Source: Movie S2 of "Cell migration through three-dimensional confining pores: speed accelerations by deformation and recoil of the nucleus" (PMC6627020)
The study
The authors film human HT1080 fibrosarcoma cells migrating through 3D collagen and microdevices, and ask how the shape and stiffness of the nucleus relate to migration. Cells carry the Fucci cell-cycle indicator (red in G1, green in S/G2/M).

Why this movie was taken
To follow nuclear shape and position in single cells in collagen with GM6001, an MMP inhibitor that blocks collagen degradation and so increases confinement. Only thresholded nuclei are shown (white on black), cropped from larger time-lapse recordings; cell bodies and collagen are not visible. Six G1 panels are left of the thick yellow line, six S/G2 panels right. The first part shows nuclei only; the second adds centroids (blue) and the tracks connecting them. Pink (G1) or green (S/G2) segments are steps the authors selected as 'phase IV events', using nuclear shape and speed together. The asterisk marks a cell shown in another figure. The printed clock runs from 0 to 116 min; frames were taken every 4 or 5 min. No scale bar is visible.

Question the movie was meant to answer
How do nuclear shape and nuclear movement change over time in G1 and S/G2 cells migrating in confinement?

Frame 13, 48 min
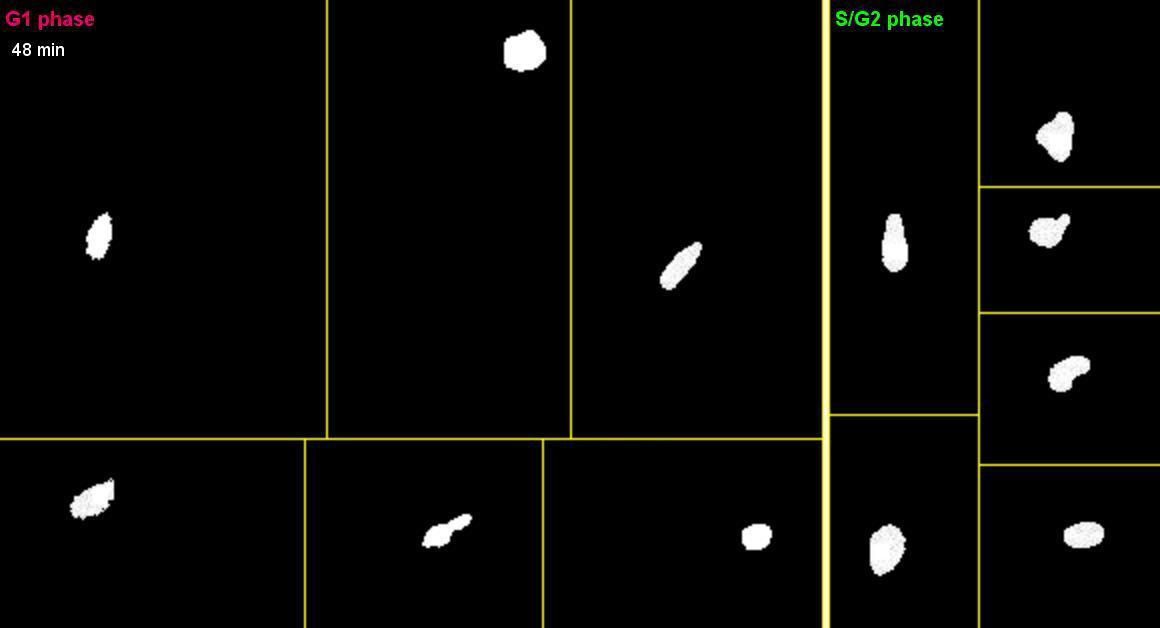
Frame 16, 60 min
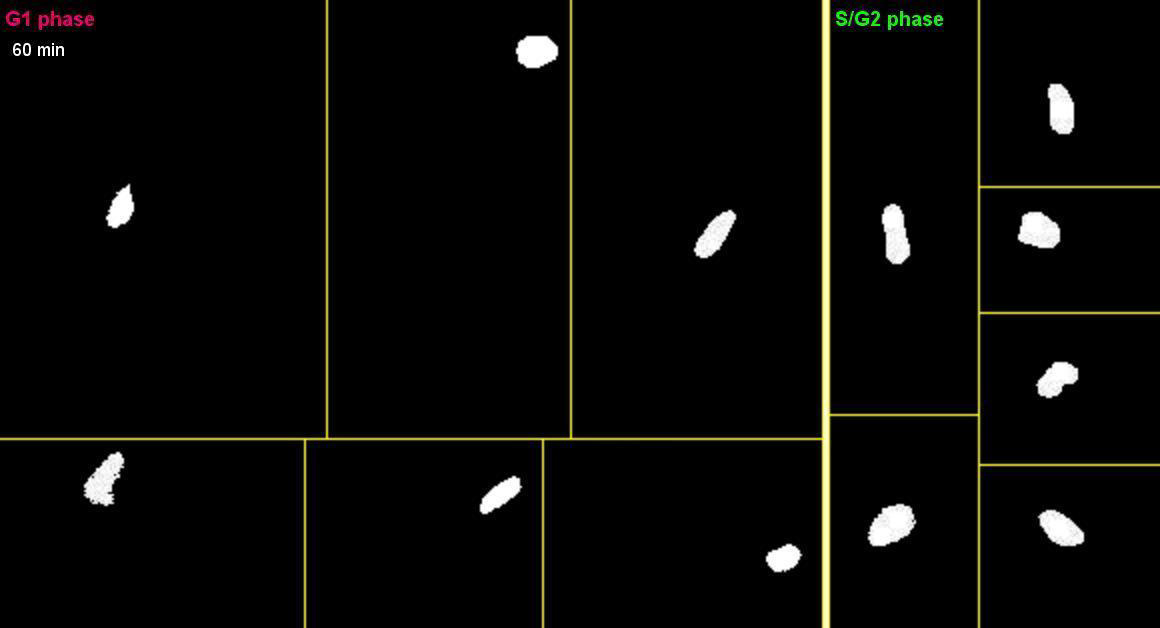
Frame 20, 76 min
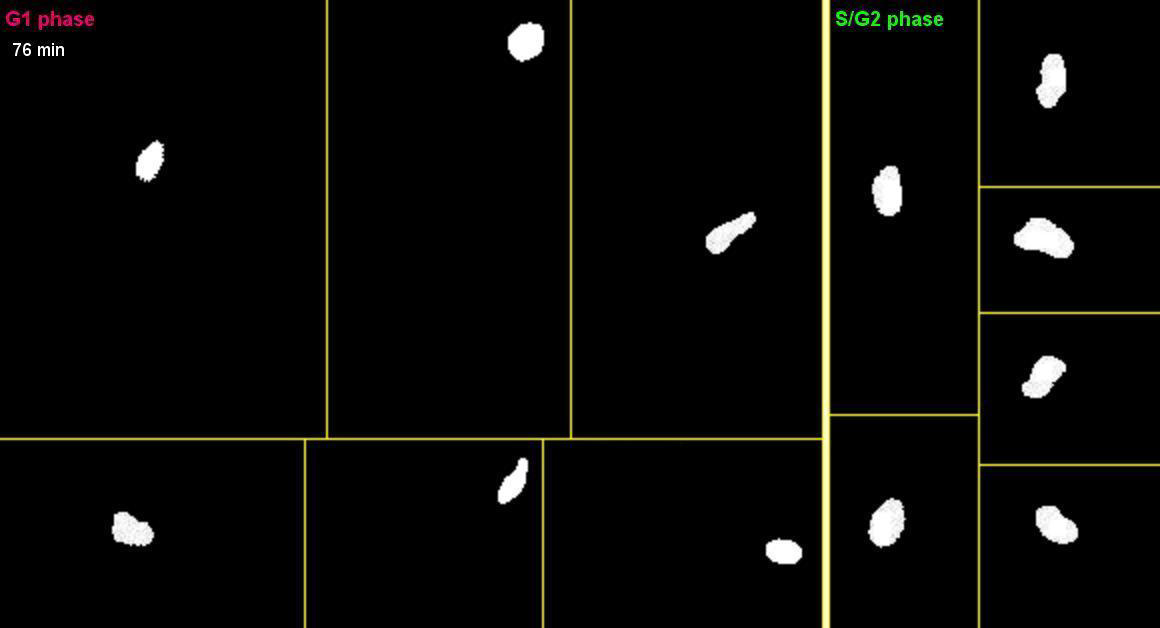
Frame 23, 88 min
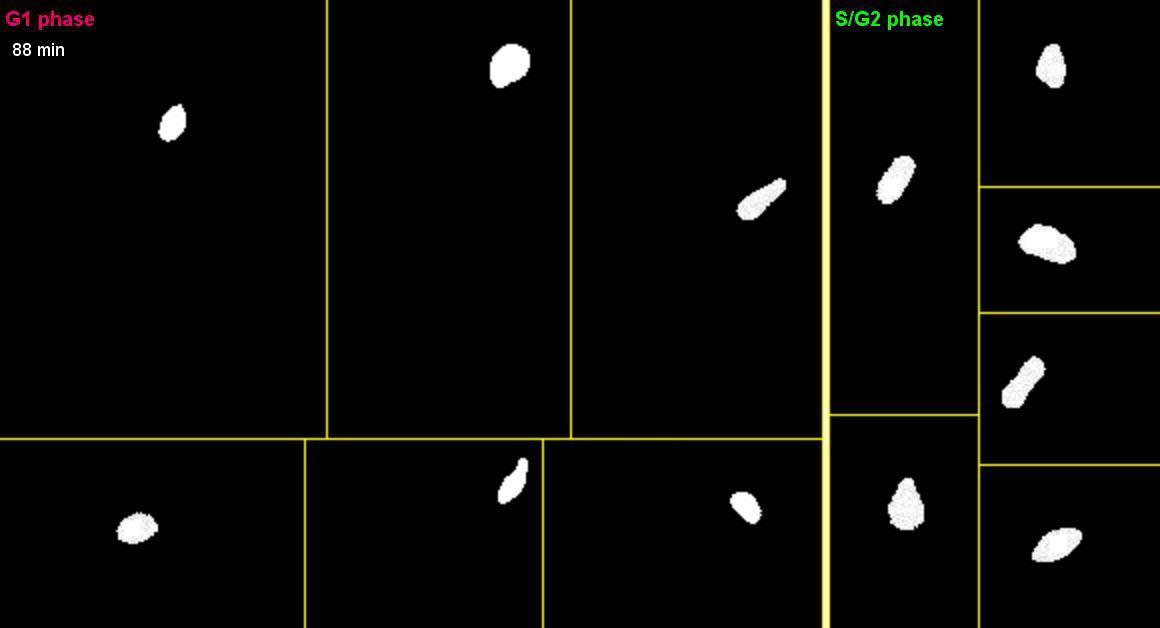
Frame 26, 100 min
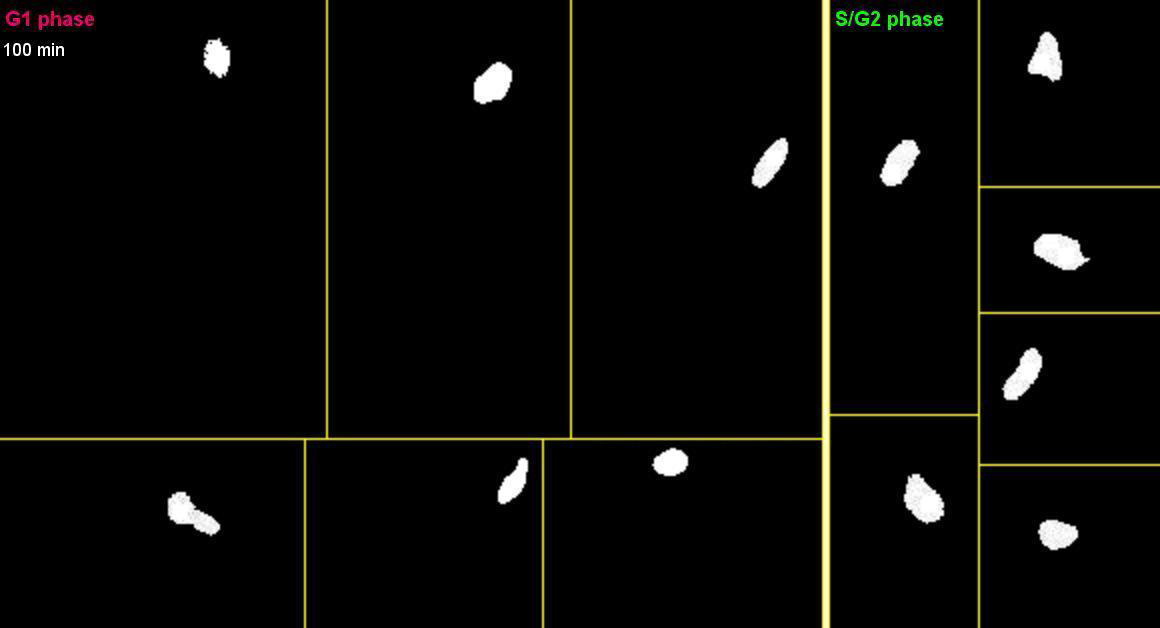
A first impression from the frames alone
The return along the same path looks faster than the outward trip and carries no phase IV mark. From about 72-76 min the nucleus turns round and retraces its track. By rough reading of positions, the stretch covered on the way back between 80 and 100 min took about 30 min on the way out. It returns as a compact oval and adds no marked step where outward steps were marked. A passage made easier by the first transit, a nucleus softened by earlier squeezing, or stronger force on return could each explain this. The path overlap and approximate timing are visible; any memory of the path is inference.

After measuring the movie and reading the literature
Nucleus retraces its path, faster only in part
One cancer-cell nucleus turned around in a collagen gel and went back along its own path; it covered one part of that path faster than before, but stop-and-go speed changes of this size are common in these cells, and a single nucleus cannot show why.

First, what could not be tested: whether the first trip made the second easier. That needs repeat transits in many cells, images of the pores and 3D tracks. None exist here.

What is seen is one small G1 nucleus that turns at about 70 min and goes back within 7.4 pixels, about 1.6 um, of its outward track. The scale comes from matching another cell in the movie to its published speeds. The stretch covered from 80 to 100 min took 33 min outward and 20 min back. No new phase IV step is drawn.

The gain is local. The upper half took 14 min out and 12 min back, equal within 4-min sampling. The lower half took 19 and 8 min. Beside the turning point the return was slower, about 12 against 7 min, so the whole retraced path differs only 1.1 to 1.25 fold. The fastest step is outward. The panel freezes after 100 min, hiding the rest. Of two G1 nuclei whose partial returns I timed, one was faster over part of its path; the other took about 12 min back against 8 out.

A 1.65-fold difference is common here. Equal stretches of the outward leg took 20 to 37 min, and 46% of window pairs in six G1 nuclei differ this much. These pairs overlap, and the share is only 15% in one steady nucleus, so this is description, not a significance test. Also against a purely chance reading, all five return steps from 80 to 100 min are fast, compared with three of sixteen outward. I still favour stop-and-go movement, slowing before a turn and running after it, as inference.

The missing marks are not settled. Marks need a speed peak with falling shape irregularity. The fastest return step hardly changes shape, and the authors' plot includes fast unmarked steps. But two of five fast return steps do fall in my index, and one of three marked steps rises. The return nucleus is elongated, not specially compact.

Softening fits poorly, since the paper links softer nuclei mostly to slower migration. Eased path, changed force and different depth remain open.

In the text and Figures 1, 2, 3 and S5 that I viewed, the source makes no out-versus-back comparison; Figure S4 was not supplied. The nearest paper opened shows that MDCK cells reverse at the edge of visited ground and move faster on conditioned substrate, yet show no significant speed variation inside the visited area. What is left as new is one anecdote.

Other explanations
(1) Path eased by the first transit (fibres moved or aligned, footprint left): about 0.15, untested. For: close retracing; faster lower half; sustained run; cells on footprint-conditioned lines move faster (PMC8257581). Against: no gain in the upper half; slow start; second nucleus not faster.
(2) Nucleus softened by earlier squeezing: about 0.03, untested. For: no strong rounding on return. Against: in this paper softer nuclei (S/G2, TSA) go with slower migration and smaller peaks, although lamin A/C loss speeds the phases before the peak.
(3) Stronger force or changed polarity on return: about 0.07, untested; cell body not shown.
(4) A different pore at another depth: about 0.05 as sole cause, untested. Centroids separate by 6-7 px in places and this is a 2D view.
(5) Artefact of freezing, splicing or drift: unlikely. Frozen frames start after the return. Drift of this one crop cannot be excluded, because crops may come from different recordings.

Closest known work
Nearest: PMC8257581 (opened at passages). MDCK cells on micropatterns reverse at the edge of visited ground, run back over it, and move faster on footprint-conditioned substrate. Same: reversal and retracing. Differs: epithelial cells on flat patterns; inside the visited domain no significant speed variation was seen.
PMC11338266 (opened at passages): MDA-MB-231 cells cross a soft channel back and forth with reversible nuclear deformation; memory by nuclear plasticity is raised only as a possibility.
PMC8956187 (opened at passages): HT-1080 cells align collagen and thereby support their own persistence; no return-speed test in the passages read.
PMC6627020 (source, opened): saltatory speed and recoil.
Left as new: one HT1080 nucleus in MMP-inhibited collagen with an out-and-back timing, an anecdote.

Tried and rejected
Panel crops in checks were misplaced (caption-strip offset) and are discarded; a check failed; a check is the corrected tracking and agrees with a check for this nucleus. Movie S5 pore kymographs gave no nucleus I could identify as crossing a narrow pore and coming back; with no positive case this is not evidence of absence. Red-pixel changes in frames 60-63 are old marks over white, not a new mark. Searches for HT1080 retracing or faster second transits in 3D gave no direct match.

